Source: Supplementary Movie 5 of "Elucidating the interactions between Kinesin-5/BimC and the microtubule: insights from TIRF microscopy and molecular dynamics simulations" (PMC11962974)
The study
The authors use single-molecule TIRF microscopy of purified proteins (no cells) and computer simulations to study how BimC, a kinesin-5 motor from the fungus Aspergillus nidulans, interacts with microtubules at different salt concentrations.

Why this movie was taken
It is one of a series filmed at 0, 50, 75 and 150 mM KCl; this one is 75 mM, in buffer with 1 mM ATP. The motor is BimC(Δ1–70)-GFP, lacking its first 70 residues. Taxol-stabilised HiLyte 647 microtubules, dim with a brighter plus end, are fixed to the coverslip. Three stacked panels show the same field: top, microtubule channel (red); middle, BimC-GFP channel (green); bottom, overlay. The legend of a companion movie says the white arrowhead marks the microtubule plus end; this movie's own legend does not mention it. One frame per second, 100 ms exposure, 5 min; the clock shows min:sec. Scale bar 5 µm.

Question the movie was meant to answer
How does BimC-GFP behave with respect to the microtubule at this salt concentration?

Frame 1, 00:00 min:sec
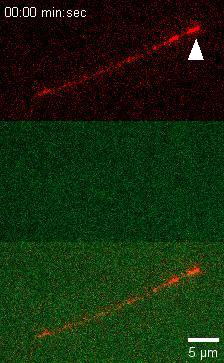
This is a purified system with one track and one motor. The track is a Taxol-stabilised microtubule about 28 µm long, fixed to the glass, so GFP displacement along it should report motor movement rather than track growth or gliding. Its strongest HiLyte signal lies toward the arrowhead end, consistent with that being the plus end.

BimC is a kinesin-5. In cells these motors typically form bipolar tetramers that crosslink antiparallel microtubules and slide them apart to build the mitotic spindle. Their motor domains use ATP binding and hydrolysis to step along tubulin, while positively charged surfaces hold them near its acidic tails. Added KCl screens that attraction, so it can alter how often the motor lands and how long it stays. In several other fungal kinesin-5s, ionic strength can even change the direction of travel. Here, at 75 mM KCl, the test is whether BimC lacking its first 70 residues binds, diffuses, walks toward one end or accumulates.

At the start the microtubule appears essentially free of motor: the GFP channel shows only diffuse, grainy background, with no spot or line along the track. Motor may not have arrived yet, or binding may be too sparse or brief to catch in a 100 ms exposure; one frame cannot separate these.

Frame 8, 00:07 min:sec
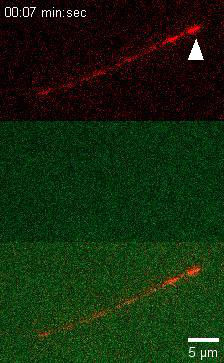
The microtubule still carries no detectable BimC seven seconds in: the GFP channel stays diffuse and grainy, with no spot on the lattice or at the plus end in the frames sampled about a second apart. A motor that landed and stayed for several seconds should have appeared as a spot persisting across neighbouring frames, so stable binding is absent or too sparse to see so far. Landings shorter than a second could still fall between the 100 ms exposures, and motor may simply not have reached the surface yet. Weakened attraction to tubulin at 75 mM KCl is another possible reason, but this interval alone cannot show it.

The track keeps its length and place, as expected for a Taxol-stabilised filament held on the glass, and its patchy label varies only with noise. It therefore remains a fixed reference for any later motor movement.

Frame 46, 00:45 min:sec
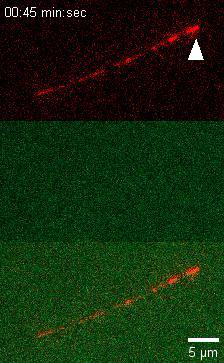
BimC still shows no detectable hold on the microtubule at 45 seconds: the GFP channel stays diffuse, with no spot or line on the lattice and no build-up at either end. This extends the earlier negative result to directed walking. In the companion film without KCl, the same construct runs toward the minus end at roughly 0.3–0.5 µm/s, far faster than the 10–70 nm/s of microtubule gliding by other kinesin-5s (PMC8232732) and close to yeast Cin8's minus-end runs of about 0.3 µm/s (PMC8456603). A motor running like that here could cross a third or more of the track in this interval, appearing a micrometre or more closer to the minus end every few seconds. No such progression appears. Long-lived binding, whether walking, diffusing or stationary, is therefore absent or too rare or faint to detect so far.

Charge screening by 75 mM KCl probably favours brief or infrequent contacts, but late arrival or a low concentration of active motor would look the same. The microtubule remains fixed and unchanged in length, so loss of the track does not explain the missing signal.

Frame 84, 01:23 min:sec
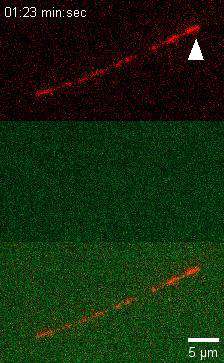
BimC still leaves no detectable trace on the microtubule at 83 seconds: the GFP channel stays diffuse over the lattice and at both ends. One compact GFP spot does stand far above the noise at 00:50, but it lies about 2.5 µm beyond the minus end, off the lattice, and is gone a second later. It is probably a motor or small aggregate touching the glass briefly, though a stray detector event could look similar. If it is motor, GFP-labelled protein is reaching the surface and can be seen in a 100 ms exposure.

The longer wait also counts against slow accumulation. Even if each motor were too faint to follow, repeated landings followed by walking and retention at one end should gradually brighten that end, and neither end has gained GFP signal. Late arrival is becoming less likely too, because a protein of this size should diffuse tens of micrometres in this time and meet the surface repeatedly. The limiting step would then probably be productive capture, with 75 mM KCl weakening the attraction to tubulin, although too little active motor remains possible.

The apparent gap in the microtubule toward its plus-end half is probably a thinly labelled stretch rather than breakage, since it deepens and fills between frames while both ends stay in place.

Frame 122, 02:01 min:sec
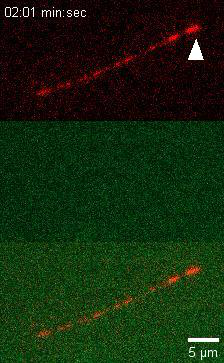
BimC still shows no stable engagement with the microtubule at two minutes: the GFP channel stays diffuse along the lattice and at both ends, and no grain above the noise recurs at a site or shifts progressively along the track. If no motor stayed for more than about six seconds on 28 µm of lattice in two minutes, such landings are probably rarer than roughly one per 20 µm per minute, assuming single GFP-labelled motors are bright enough to see.

With 1 mM ATP, kinesins generally pass through a weakly bound ADP state each cycle, when electrostatic contacts help prevent detachment. Screening by 75 mM KCl could therefore shorten visits as well as reduce captures, but this movie alone cannot exclude too little active motor.

The microtubule keeps both ends in place, and its earlier gap has largely filled in at the same position, which fits a thinly labelled stretch of intact lattice better than breakage.

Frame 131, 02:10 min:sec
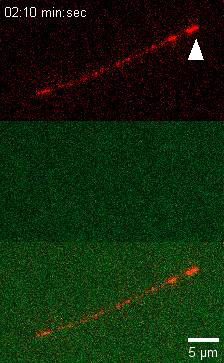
BimC remains without a detectable hold on the microtubule: over these nine seconds, sampled every one to two seconds, the GFP channel shows no spot that recurs on the lattice or at either end. A bright enough motor staying longer than about two seconds should have appeared at least twice, so this closer look tightens the limit on residence for this short window, though not on the overall landing rate. One faint GFP grain at 02:04 lies several micrometres off the track and does not recur, so it is not evidence of binding; it is probably noise.

Bleaching of bound motors is an unlikely explanation, because motors newly arriving from solution should still carry unbleached GFP. Very brief contacts, rare capture at 75 mM KCl and too little active motor all remain possible. The microtubule keeps its length and position, and its patchy label only flickers.

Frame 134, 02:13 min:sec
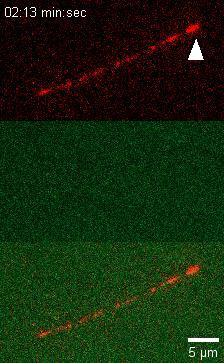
BimC still makes no detectable contact with the microtubule. In four consecutive one-second frames, the GFP channel shows no spot on the lattice or at either end, so no sufficiently bright motor stayed bound across this short window.

Fast sliding on the lattice would not easily hide a bound motor. Even a kinesin diffusing along its track at about 0.1 µm²/s, a plausible value from other motors, would move only some 0.1–0.2 µm during a 100 ms exposure and remain a compact spot. A motor free in solution would move micrometres in that time and blur into the background. Any active BimC present is therefore probably unbound or touching tubulin only briefly, as charge screening at 75 mM KCl could cause, but the diffuse GFP background cannot show how much motor is there.

The microtubule keeps both ends in place. A faint side streak at 02:11 is gone a second later, so it is not evidence of splitting or branching.

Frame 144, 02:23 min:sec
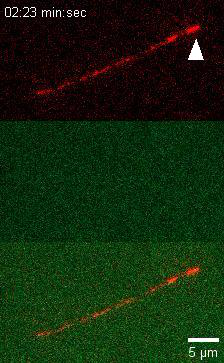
BimC still has no detectable hold on the microtubule. Over these ten seconds, sampled every one to two seconds, no GFP spot recurs on the lattice and neither end gains signal. The system has not visibly changed, so the limits already set on long-lived binding and end accumulation simply extend to 02:23.

The construct itself may contribute. Earlier biochemical work on BimC found a second microtubule-binding region attached to the N-terminal side of its motor domain, and removing residues 1–70 probably takes away much of that extra contact. The motor domains would then have to capture and hold tubulin with less help, which could make 75 mM KCl harder to withstand. This movie cannot test that idea without the full-length motor or the lower-salt films, and too little active motor would still look the same.

The microtubule keeps both ends in place, and its label gaps continue to open and close without any lasting break.

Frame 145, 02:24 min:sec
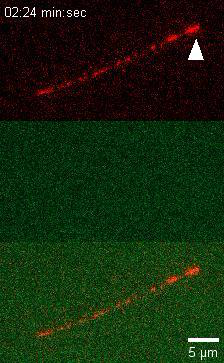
BimC still makes no detectable contact with the microtubule. In the one second to 02:24, no GFP spot appears on the lattice or at either end, so the system has not visibly changed and the earlier limits on binding stand. A single step of this length adds little on its own: it could show a new landing, but it cannot exclude contacts that begin and end between exposures.

The microtubule looks more beaded along its middle, but this probably reflects noise in a sparsely labelled lattice rather than damage. Both ends and the brighter plus-end segment hold their places, and the previous frame's gap on the minus-end side of that segment now contains signal while other gaps have opened. Light-induced breakage, which can occur in fluorescent microtubules, should instead leave gaps that persist or widen. The track therefore still appears available for BimC to bind.

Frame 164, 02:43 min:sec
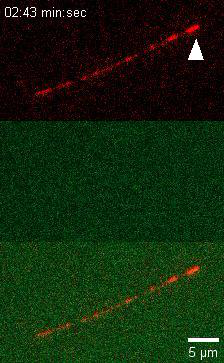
BimC still shows no detectable engagement with the microtubule. Across these 19 seconds, sampled every three to four seconds, the GFP channel shows no spot recurring on the lattice and no build-up at either end. This again argues against a long walk or stable attachment, but visits shorter than the sampling gaps could be missed. One faint GFP grain at 02:43 lies about 1.4 µm off the track. It barely exceeds the background grain, so it could be noise or a motor briefly stuck to the glass, and is not evidence of microtubule binding.

The microtubule holds both ends in place, and a dim gap about a quarter of its length from the minus end recurs from 02:37 to 02:43. A sparsely labelled stretch is the likelier cause, because weak signal bridged it at 02:30 and it has not clearly widened; local damage remains possible. Most of the lattice stays continuous enough to offer binding sites, so a short gap would not explain BimC's absence.

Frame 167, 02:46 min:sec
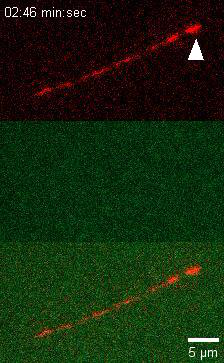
BimC still makes no detectable contact with the microtubule. In four consecutive one-second frames, no GFP spot appears on the lattice and neither end gains signal, so any adequately bright motor that bound must have left between exposures. The faint off-track grain at 02:43 is gone one second later. A motor adsorbed to the glass would often persist longer, so noise is now the likelier reading, though a brief touch or rapid bleaching cannot be ruled out.

The dim stretch about a quarter of the way from the minus end narrows at 02:44, reopens at 02:45 and is largely bridged by weak signal at 02:46. A severed microtubule would not be expected to rejoin so quickly, so this supports sparse labelling over a lasting break. The lattice therefore probably remains continuous and available, leaving weak capture at 75 mM KCl or too little active motor as explanations for BimC's absence.

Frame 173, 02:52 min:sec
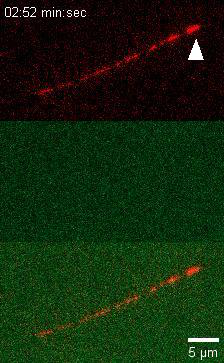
BimC still makes no detectable contact with the microtubule. Across seven consecutive one-second frames, no GFP spot appears on the lattice and neither end gains signal. At the 0.3–0.5 µm/s this construct reaches in the companion film without KCl, a run starting here would shift by about 2–3 µm in these six seconds, leaving a steady march of spots toward the minus end. None appears, and no fixed spot recurs either. Even a half-second visit would have roughly a 60% chance of overlapping an exposure, although a dim, partly exposed motor could be lost in the grain. Any contacts are therefore probably rare, much shorter than a second, or too faint to see. That fits weak capture at 75 mM KCl, which the binding and walking without KCl make the likelier cause, but the amount of active motor in this chamber remains unknown.

The dim stretch a quarter of the way from the minus end is bridged at 02:47, opens at 02:50 and is bridged again at 02:51, which further supports sparse labelling on an intact, stationary track.

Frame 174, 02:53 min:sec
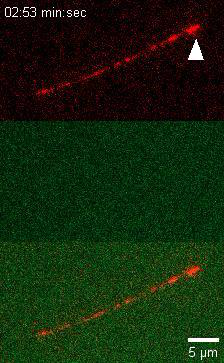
BimC still makes no detectable contact with the microtubule. In this one-second step no GFP spot appears on the lattice, neither end gains signal, and the overlay shows only microtubule label along the track. The system has not visibly changed. One more empty exposure barely tightens the limit on binding, and it cannot separate weak capture at 75 mM KCl from too little active motor.

The microtubule keeps both ends in place. The gap on the minus-end side of its brighter plus-end segment at 02:52 is bridged by weak signal a second later, while a narrower one opens nearer the middle. Both lie at stretches that have been dim in earlier frames too, so few detected photons from thinly labelled lattice explain which one looks empty at a given moment. They do not suggest tubulin loss, which Taxol should in any case resist, so the lattice probably still offers BimC continuous binding sites.

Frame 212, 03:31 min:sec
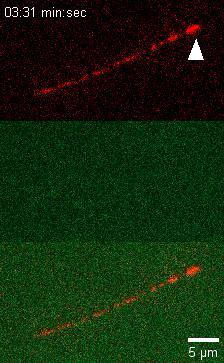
BimC still shows no stable engagement with the microtubule. Across these 38 seconds, sampled every six to seven seconds, no GFP spot recurs on the lattice and neither end gains signal. With three and a half minutes now watched, landings lasting more than about seven seconds are probably rarer than one per 30 µm per minute, again assuming single motors are bright enough to see.

Some yeast kinesin-5s gather into clusters on the microtubule, often near the minus end. Nothing here resembles the start of such a cluster: the minus end stays as free of GFP as the rest of the track. Clustering needs motors to remain bound long enough to meet, which weak capture at 75 mM KCl would probably prevent, though too little active motor remains possible.

The microtubule stays in place. A gap beside its brighter plus-end segment at 03:18 is partly bridged by 03:31, again suggesting sparse labelling rather than breakage.

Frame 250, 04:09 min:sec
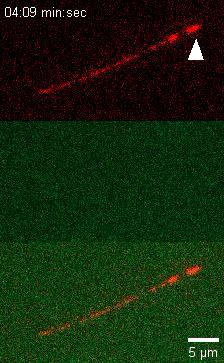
BimC still shows no stable hold on the microtubule. Over these 38 seconds, sampled every six to seven seconds, the GFP channel shows no recurring spot on the lattice and no gain at either end. The system has not visibly changed, although briefer visits could fall between the sampled frames.

Even immobile motors are missing from the track. In many kinesin preparations, a few damaged molecules lock onto microtubules and remain as static spots, and after four minutes even rare ones might have collected here. Averaging these frames does bring out a few very faint, fixed GFP spots on the surrounding glass, but none stands out on the lattice. They may be adsorbed motor or only fluorescent impurity, and they are too sparse to expect one on the track by chance. An empty track could mean that 75 mM KCl limits initial capture, rather than only interrupting walking after motors land. It also keeps too little active motor a serious possibility; a clean preparation would look the same.

The microtubule keeps its ends in place. The dim stretch on the minus-end side of its plus-end segment stays where it was and only varies in depth, consistent with sparse label on an intact track.

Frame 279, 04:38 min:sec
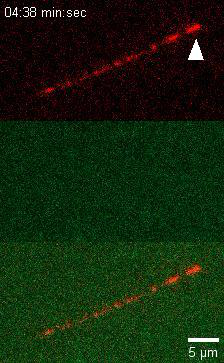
BimC still shows no detectable engagement with the microtubule. Over these 29 seconds, sampled every four to five seconds, no GFP spot recurs on the lattice and neither end gains signal, so nothing suggests delayed binding or slow accumulation even after more than four and a half minutes.

A single track offers less to hold than a bundle. In cells, kinesin-5 can bind two antiparallel microtubules at once, and Eg5, a vertebrate relative, diffuses on one filament but walks processively when crosslinking two (PMC8232732). Here, any BimC tetramer could engage with only one of its motor pairs. That alone does not explain the empty track, because the companion film without KCl shows the same construct landing and running on a single microtubule. It probably leaves the motor more dependent on electrostatic contacts that 75 mM KCl weakens. An empty single microtubule therefore need not mean the motor would fail in a bundle, and too little active motor remains possible.

The microtubule keeps its length and position. The dim stretch toward its plus-end half is still present at 04:38, where it was at 04:09, again fitting sparse label on an intact track.

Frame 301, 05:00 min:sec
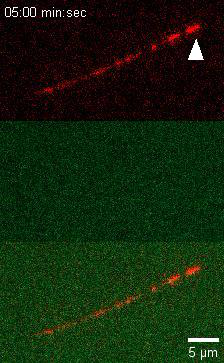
BimC ends the five minutes as it began, with no detectable hold on the microtubule. In these last 22 seconds no GFP spot appears on the lattice and neither end gains signal. Over the whole movie no exposure shows a spot above the noise on the track, so landings lasting more than a second or two are probably rarer than one per 45 µm per minute, if motors stand out here as they do in the film without KCl.

For this track, the answer at 75 mM KCl is therefore no observed walking, diffusion, clustering or end accumulation, and direction of travel cannot be assessed. The favoured mechanism is that salt screens the contacts needed to capture and hold tubulin. The companion film at 0 mM KCl supports it: there the same construct lands, runs toward the minus end and collects at it. Not every kinesin-5 is so sensitive, since yeast Cin8 still walks at 140 mM KCl (PMC8456603); losing residues 1–70 may contribute. The amount of active motor in this chamber remains unmeasured.

The microtubule keeps both ends in place. The gap toward its plus-end half is bridged at 04:49 and open again by 04:53, so sparse label remains likelier than breakage.

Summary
Kinesin-5 motors such as BimC use ATP to step along microtubules, while positively charged surfaces help hold them near tubulin's acidic tails. In cells, they usually work as tetramers that crosslink and slide spindle microtubules. Here one Taxol-stabilised microtubule, about 28 µm long, offered BimC(Δ1–70)-GFP a fixed track in 75 mM KCl and 1 mM ATP.

BimC made no detectable contact from 00:00 to 05:00. In none of the exposures, one per second, did a GFP spot rise above the noise on the lattice, and neither end gained signal. The clearest GFP spot, at 00:50, lasted one frame and lay about 2.5 µm beyond the minus end; fainter grains at 02:04 and 02:43 also lay off the track. A few very faint fixed spots on the glass emerge only on averaging.

The microtubule kept its length and position. Its dim stretches stayed at fixed places and varied only in depth, so the track was probably intact. Salt screening of motor–tubulin attraction is the favoured explanation for the empty track, because the same construct lands and walks on a single microtubule in the companion film without KCl. This movie itself does not show how much active motor was present.

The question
At 75 mM KCl, BimC-GFP showed no detectable binding, walking, diffusion, clustering or end accumulation on this microtubule. The GFP panel shows this at 00:00, 02:01, 02:24, 02:53 and 05:00, and the consecutive frames between confirm it. Landings longer than a second or two were probably rarer than one per 45 µm per minute, if motors stand out as they do at 0 mM KCl.

Direction and speed cannot be assessed here. At 0 mM KCl the same construct runs toward the minus end at roughly 0.3–0.5 µm/s and collects there. The authors report no landing at 50, 75 or 150 mM, although one GFP spot stays near the minus end for about 14 s in the 50 mM film. The series therefore favours salt as the cause. Contacts between exposures could be missed, and this chamber has no internal check that active motor was present.

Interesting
1. BimC left no persistent static spots on the track, even though damaged kinesins often lock onto microtubules. Salt may block initial capture rather than only stepping, or active motor may be scarce. I am fairly sure of the absence and unsure of the cause. Adding AMP-PNP, which usually strengthens kinesin binding, or lowering KCl in the same chamber would test this.

2. Neither microtubule end collected BimC over five minutes, whereas the minus end brightens in the film without KCl. Yeast Cin8, by contrast, still walks toward minus ends at 140 mM KCl (PMC8456603), so BimC(Δ1–70) seems unusually salt-sensitive for a fungal kinesin-5. I am fairly sure of the absence here and only moderately sure of the comparison, since buffers and constructs differ. Full-length BimC at the same salt, and antiparallel bundles where both motor pairs can engage, would test this.

3. The microtubule label shows dim stretches that keep their places throughout, notably beside its plus-end segment and about a quarter of the way from the minus end. Sparse labelled tubulin is likely, since averaging shows signal across them, but local lattice defects remain possible (low confidence). Adding differently labelled tubulin to look for incorporation at those sites would help distinguish them.

